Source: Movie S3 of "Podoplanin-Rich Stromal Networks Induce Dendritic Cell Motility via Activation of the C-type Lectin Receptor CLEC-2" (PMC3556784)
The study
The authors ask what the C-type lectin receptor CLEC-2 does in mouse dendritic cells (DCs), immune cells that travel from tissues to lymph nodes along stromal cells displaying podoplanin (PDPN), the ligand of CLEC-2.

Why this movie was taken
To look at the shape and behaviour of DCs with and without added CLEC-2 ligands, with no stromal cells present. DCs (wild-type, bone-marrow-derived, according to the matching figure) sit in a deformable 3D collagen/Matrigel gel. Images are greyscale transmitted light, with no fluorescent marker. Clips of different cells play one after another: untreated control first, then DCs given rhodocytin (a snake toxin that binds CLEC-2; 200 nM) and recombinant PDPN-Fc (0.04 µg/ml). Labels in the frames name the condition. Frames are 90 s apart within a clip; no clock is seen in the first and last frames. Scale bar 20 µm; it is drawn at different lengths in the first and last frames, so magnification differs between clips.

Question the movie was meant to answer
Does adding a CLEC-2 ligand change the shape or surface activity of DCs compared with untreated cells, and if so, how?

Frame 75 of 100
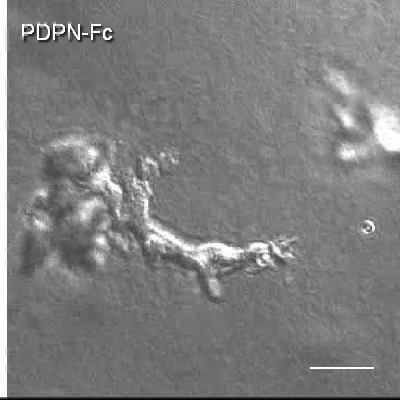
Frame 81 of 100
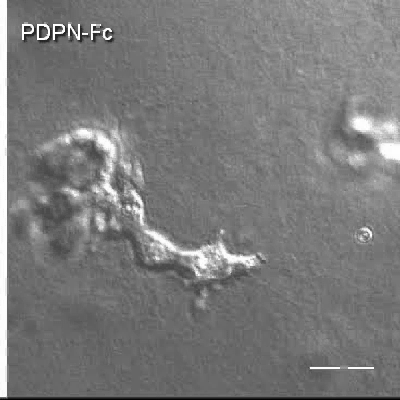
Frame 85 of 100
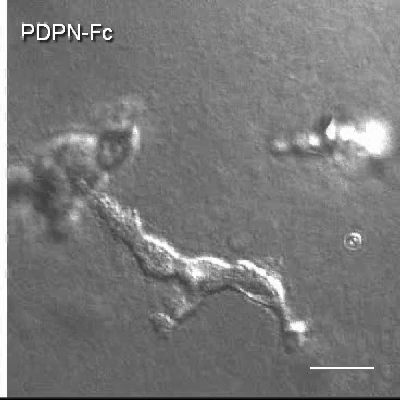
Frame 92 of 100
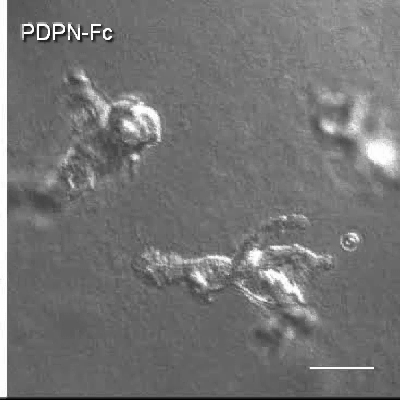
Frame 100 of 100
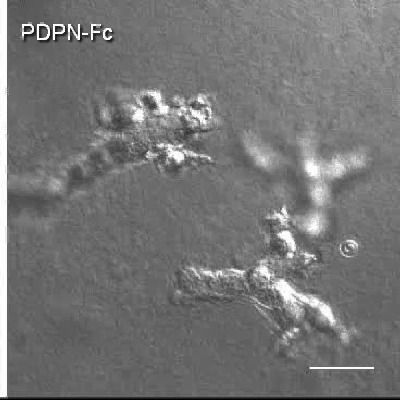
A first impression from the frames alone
A smooth round body lies beyond the waist, so the nucleus may have moved into the fan. From frame 91 a sharp, curved boundary marks the waist, and a smooth rounded structure roughly 8 µm across sits on the fan side in frames 94 and 97. The part behind the waist is a granular, even cylinder. The notes place the main body in that rear part, but the round structure is a reasonable candidate for the nucleus. If so, the creep toward the fan begins when the nucleus has passed the constriction, which would explain why long arms earlier gave no migration. Other readings are a large macropinosome, a folded lobe, or a border between two overlapping cells.

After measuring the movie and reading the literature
Round swelling past waist, not shown to be nucleus
In one branching dendritic cell a smooth rounded swelling appears beyond a narrow waist, but no passage of a nucleus is seen and the original cell-body swelling is still about 30 micrometres behind when it forms, so the base of a growing branch is a somewhat better reading than a relocated nucleus, which no label in the movie can confirm or exclude.

The test that would settle this, a nuclear label, does not exist for this movie, and the substitute I could run, fine texture, failed: control cell bodies, which must contain the nucleus, are as smooth as the disputed body in 3 of 4 frames. Everything below concerns one event in one cell.

What is seen: in all 8 frames from 90 to 97 a dark-centred, rounded body lies just beyond the waist, its edges about 8-9 µm apart in the 3 frames profiled. It is on average smoother than the cylinder behind, though the ranges overlap and the cylinder is similar in 2 of 8 frames.

Its history gives no sign of a passage. The waist and the arm edge go back to frames 82-85, and the site is already smooth in frames 83-89. The swelling that was the cell body from early in the clip keeps its place from frame 67 to 91 and coexists with the round body in both frames 90 and 91, about 30 µm behind. By frames 98-100 the body is no longer round and branches extend from it. I read it as the swollen base of a branch, at about 0.55.

Several results go against that. The edges are clear and the size is steady for about 10 minutes. The smoothness fits a nucleus. The old swelling is granular and thinned from roughly 30-35 to 22 pixels before vanishing. The similar bulb at frame 70 is granular, so it is a precedent in shape only. In the paper's single fixed PDPN-Fc example the nucleus lies where the fan narrows. A nucleus that moved forward before frame 83 stays possible, at about 0.25. A macropinosome or cell overlap is less likely.

The creep toward the fan is real but small: 5-6 µm in 13.5 minutes without matching drift of a debris marker. It begins at frames 91-92, as the rear tip lets go and contact with a neighbour is lost. Its cause is untested; rear release is a sufficient candidate, seen once.

The source paper follows protrusions, not nuclei, in this assay; Figures 6 and S4 add nothing on nuclei. Four other movies show no repeat in sampled frames and cannot test it.

The nearest paper I opened, PMC4796365, already shows with labelled nuclei that nuclear passage limits dendritic cells in constrictions. Only the CLEC-2 setting would be new, and it is not shown here. A live DNA stain would decide: the branch-base reading predicts a nucleus behind the waist.

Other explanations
(a) Nucleus already beyond the waist: about 0.25. FOR: size, smoothness equal to nucleus-containing control bodies (3 of 4 frames), persistence, thinning of the old swelling, shift of projected area at 90-92. The smoothness already there at 83-89 also fits a nucleus that arrived before 83, when the arm was 20-29 px (6-9 µm) wide in most frames. AGAINST: no passage seen; not both in the old swelling at 91 and in the round body; roundness lost within 3 frames. (b) Large macropinosome or vacuole: about 0.10. Immature DCs make them at the front (PMC4491822); no closure or shrinkage seen, outline runs into the lobe edge. (c) Border of two overlapping cells: about 0.10. Sharp dark line, neighbours close; but the front part is followed as an outgrowth of the same cell in 66-85, and the upper-right cell is defocused and overlaps only in 97-100. (d) Splice or compression artefact: rejected; the object moves and persists over 8 frames.

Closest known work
Nearest: PMC4796365 (opened, passages): labelled nuclei of immature BMDCs in constrictions; the front enters first without slowing and nuclear engagement then limits passage. Same principle as the reader's; differs in channels, labels and no CLEC-2 ligand. PMC12307229 (opened, passages): DCs in 1.7-3.5 mg/ml collagen place the nucleus behind the MTOC in dense gels and dilate the path with central actin; chemokine-guided. PMC7265309 (opened, passages): retraction of competing DC protrusions. PMC4491822 (opened, passages): macropinosomes at the DC front, basis for rival (b). PMC3556784 (source, opened passages and figures): same assay, static DAPI. Left as new: only the CLEC-2 ligand setting, and that is unproven here. Renkawitz 2019 was seen only as a citation, not opened.

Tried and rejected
Texture as a nuclear test: run on control cells known to contain a nucleus, it does not discriminate; same-site smoothness before frame 90 therefore cuts both ways. The frame-70 bulb as a like-for-like precedent: withdrawn for texture, kept for shape. Rhodocytin cell bodies are granular (median 7.6, n=4), so contrast and focus differ between clips. Column-thickness kymograph: confounded by arms and neighbours. Front/rear area split: inflated by defocused arms and, in 99-100, another cell. Tracking the body back before 90 slides along the branch edge. Edge widths are erratic where side arms cross (frames 66, 75, 86, 92). No live nuclear marker in sampled frames of mmc5-8.

